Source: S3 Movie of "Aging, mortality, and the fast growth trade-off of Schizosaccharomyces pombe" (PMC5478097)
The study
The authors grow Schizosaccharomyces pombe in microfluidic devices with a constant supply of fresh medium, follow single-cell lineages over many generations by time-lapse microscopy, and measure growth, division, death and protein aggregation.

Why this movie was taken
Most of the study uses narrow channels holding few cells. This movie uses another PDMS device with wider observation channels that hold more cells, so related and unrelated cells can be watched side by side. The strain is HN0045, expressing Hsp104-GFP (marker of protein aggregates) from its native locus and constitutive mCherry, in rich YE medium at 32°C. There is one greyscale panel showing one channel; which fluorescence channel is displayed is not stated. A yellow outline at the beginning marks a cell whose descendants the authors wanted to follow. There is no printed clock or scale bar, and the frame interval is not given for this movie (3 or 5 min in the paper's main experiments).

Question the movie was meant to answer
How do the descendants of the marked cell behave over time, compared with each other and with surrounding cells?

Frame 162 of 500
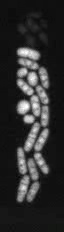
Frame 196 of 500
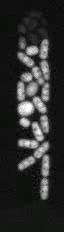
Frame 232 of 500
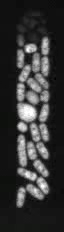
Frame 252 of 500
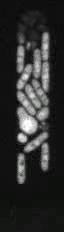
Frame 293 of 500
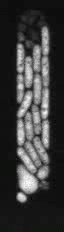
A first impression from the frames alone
A nearly even septum is followed by opposite sister fates: one swells, the other stops growing. Seen: at frame 129 the septum of the wide mother lies close to the middle, with only slightly unequal halves. By 143 one daughter is a larger sphere, and it enlarges until about 270. The other remains a small ovoid of almost constant size until both leave at 299. Inference: most of the size difference arises after septation, so growth capacity rather than cytoplasmic volume was unequally inherited. Chromosome missegregation, with one daughter lacking a functional nucleus, would explain a bright but non-growing sister beside a growing one. Unequal inheritance of polarity or growth factors is an alternative. The egg-shaped cell and its small rounded sister may repeat the pattern.

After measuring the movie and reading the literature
Dying yeast sisters: one swells, one stalls
In a family of fission yeast dying together, one abnormally wide cell split about 57:43, and the larger daughter then grew about fourfold in outline into a ball while the smaller, though still fluorescent, did not grow; 3 of 6 dying sister pairs measured behaved this way.

The test that matters for cause, a nuclear marker in both sisters, cannot be run on these movies. What follows is therefore about growth, not mechanism.

A wide, bright cell of a dying family forms a septum at frame 126 and separates at 138-140. The upper daughter rounds up and enlarges from 94 to about 390 px2 by frame 297, and its summed fluorescence rises at least fourfold, so it makes protein and does not only take up water. The lower daughter stays bright, goes from 79 to 68 px2 and gains no fluorescence. The first reader saw this correctly.

The septum was not nearly even. The halves differ by 1.33 in area and 1.47 in fluorescence, although the first frame after separation gives only 1.19 in area. Healthy medians are 1.06 and 1.08. The future grower was already brighter before septation. The ratio still climbs to about 5.8, so most of the difference arises later.

How general is it? Of six dying pairs tracked, three have a larger sister that enlarges beside a static one: the sphere, the egg cell (95 to 120 beside 65 to 68) and one S4 pair (244 to 332 beside 181 to 173). Three do not fit. In the top pair neither swells and the brighter one dies first. In S4 pair 3 neither grows although their sizes differ 1.6-fold, and in S4 pair 4 the slightly smaller one enlarges. The egg cell gains area without fluorescence, so clear unequal synthesis rests on one pair. An automated survey of sick pairs mostly found no growth in either sister, but largely re-counts stationary cells. The healthy control flagged a similar split in 13% of S4 pairs and 2% of S5 pairs, unchecked.

The best reading is that a dying family's last division sometimes leaves one daughter able to grow and the other not. Unequal nuclear or genomic inheritance is a reasonable first guess, given the bright zone in the future grower and rDNA defects before death in 56/141 cases in Spivey et al.. Different timing of one dying programme is nearly as likely.

The source shows this movie in S4 Fig F and similar large and small dying cells in S4 Fig D, described as synchronous Type I death; Figs 2 and 6 do not compare sisters. Spivey et al., opened, already found that most last siblings do not grow. What remains new is a measured contrast in one pair. A histone or nuclear-envelope marker in dying families would decide the cause.

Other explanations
1. One shared dying programme with different timing of arrest or loss of wall/turgor integrity in each sister (about 30%). For: 2 of 6 pairs have no grower, one sister can die first, and two enlarging cells (main 2, S4 4a) gain little or no fluorescence. Against: the sphere's small sister stays bright and intact to 297.
2. Size/content threshold: the smaller half falls below a viable amount (about 15%). For: the non-grower was the smaller in 3 of 3 fitting pairs. Against: S4 pair 3, ratio 1.6, has a larger sister that does not grow; in S4 pair 4 the smaller enlarges. Whether healthy pairs with equally unequal birth sizes both grow was not tested separately.
3. Unequal inheritance of aggregate or polarity/growth machinery (about 10%). Untested; the source argues that aggregate load does not determine growth or fate.
4. Artefact (focus, depth, squeezing, saturation; under 5% for the sphere pair). Saturation affects intensity, not outline; neighbours grow and divide normally. Confinement may explain the pear shape after about 235.

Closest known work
PMC5332158 (Spivey et al. 2017 eLife; opened): nearest. Last siblings of dying cells: 66% (n=135) never divided and typically did not grow, 20% (n=40) healthy; 24% of deaths confined to one sibling; rDNA defects in 56/141 before death. Same: sister fates after a terminal division, and a genome-instability explanation. Left as new: in one pair, measured growth of a swelling sister next to a non-growing but intact sister when both belong to a dying family.
PMC5478097 (source; opened in passages): shows swollen and small dying relatives, treated as one synchronous fate.
PMC5597794 (commentary; opened in passages): random partition of aggregates; no swelling sister in the passages seen.
PMC7814194 (nuclear displacement) and PMC6037054 (cut mutants): title and opening only, not opened.
The source's refs 8-10 on unequal volume and death of the larger cell: known only from the source's sentence, not read; they could be closer than Spivey et al.

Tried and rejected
Automated tracking of sick pairs in S4 (23 events) and S5 (7): median growth of both sisters about 1.0 and in 96-100% neither exceeded 1.2, which goes against the pattern; many events are repeated splits of the same stationary objects, so I do not count them as a fair test either way. The healthy control is selective (87 of 3,533 and 80 of 1,980 events could be followed in all). A parallel script printed nothing. Mother-splitting before frame 126 has no true septum and was ignored; an earlier version crashed. First tracks of the egg pair and S4 family started in wrong places and were repeated; the first frame of S4 4a is a fragment and was dropped. Counting nuclei in mCherry profiles was given up. My earlier statements that the smaller sister was always the non-grower and that healthy pairs almost never show the pattern were wrong and are withdrawn.

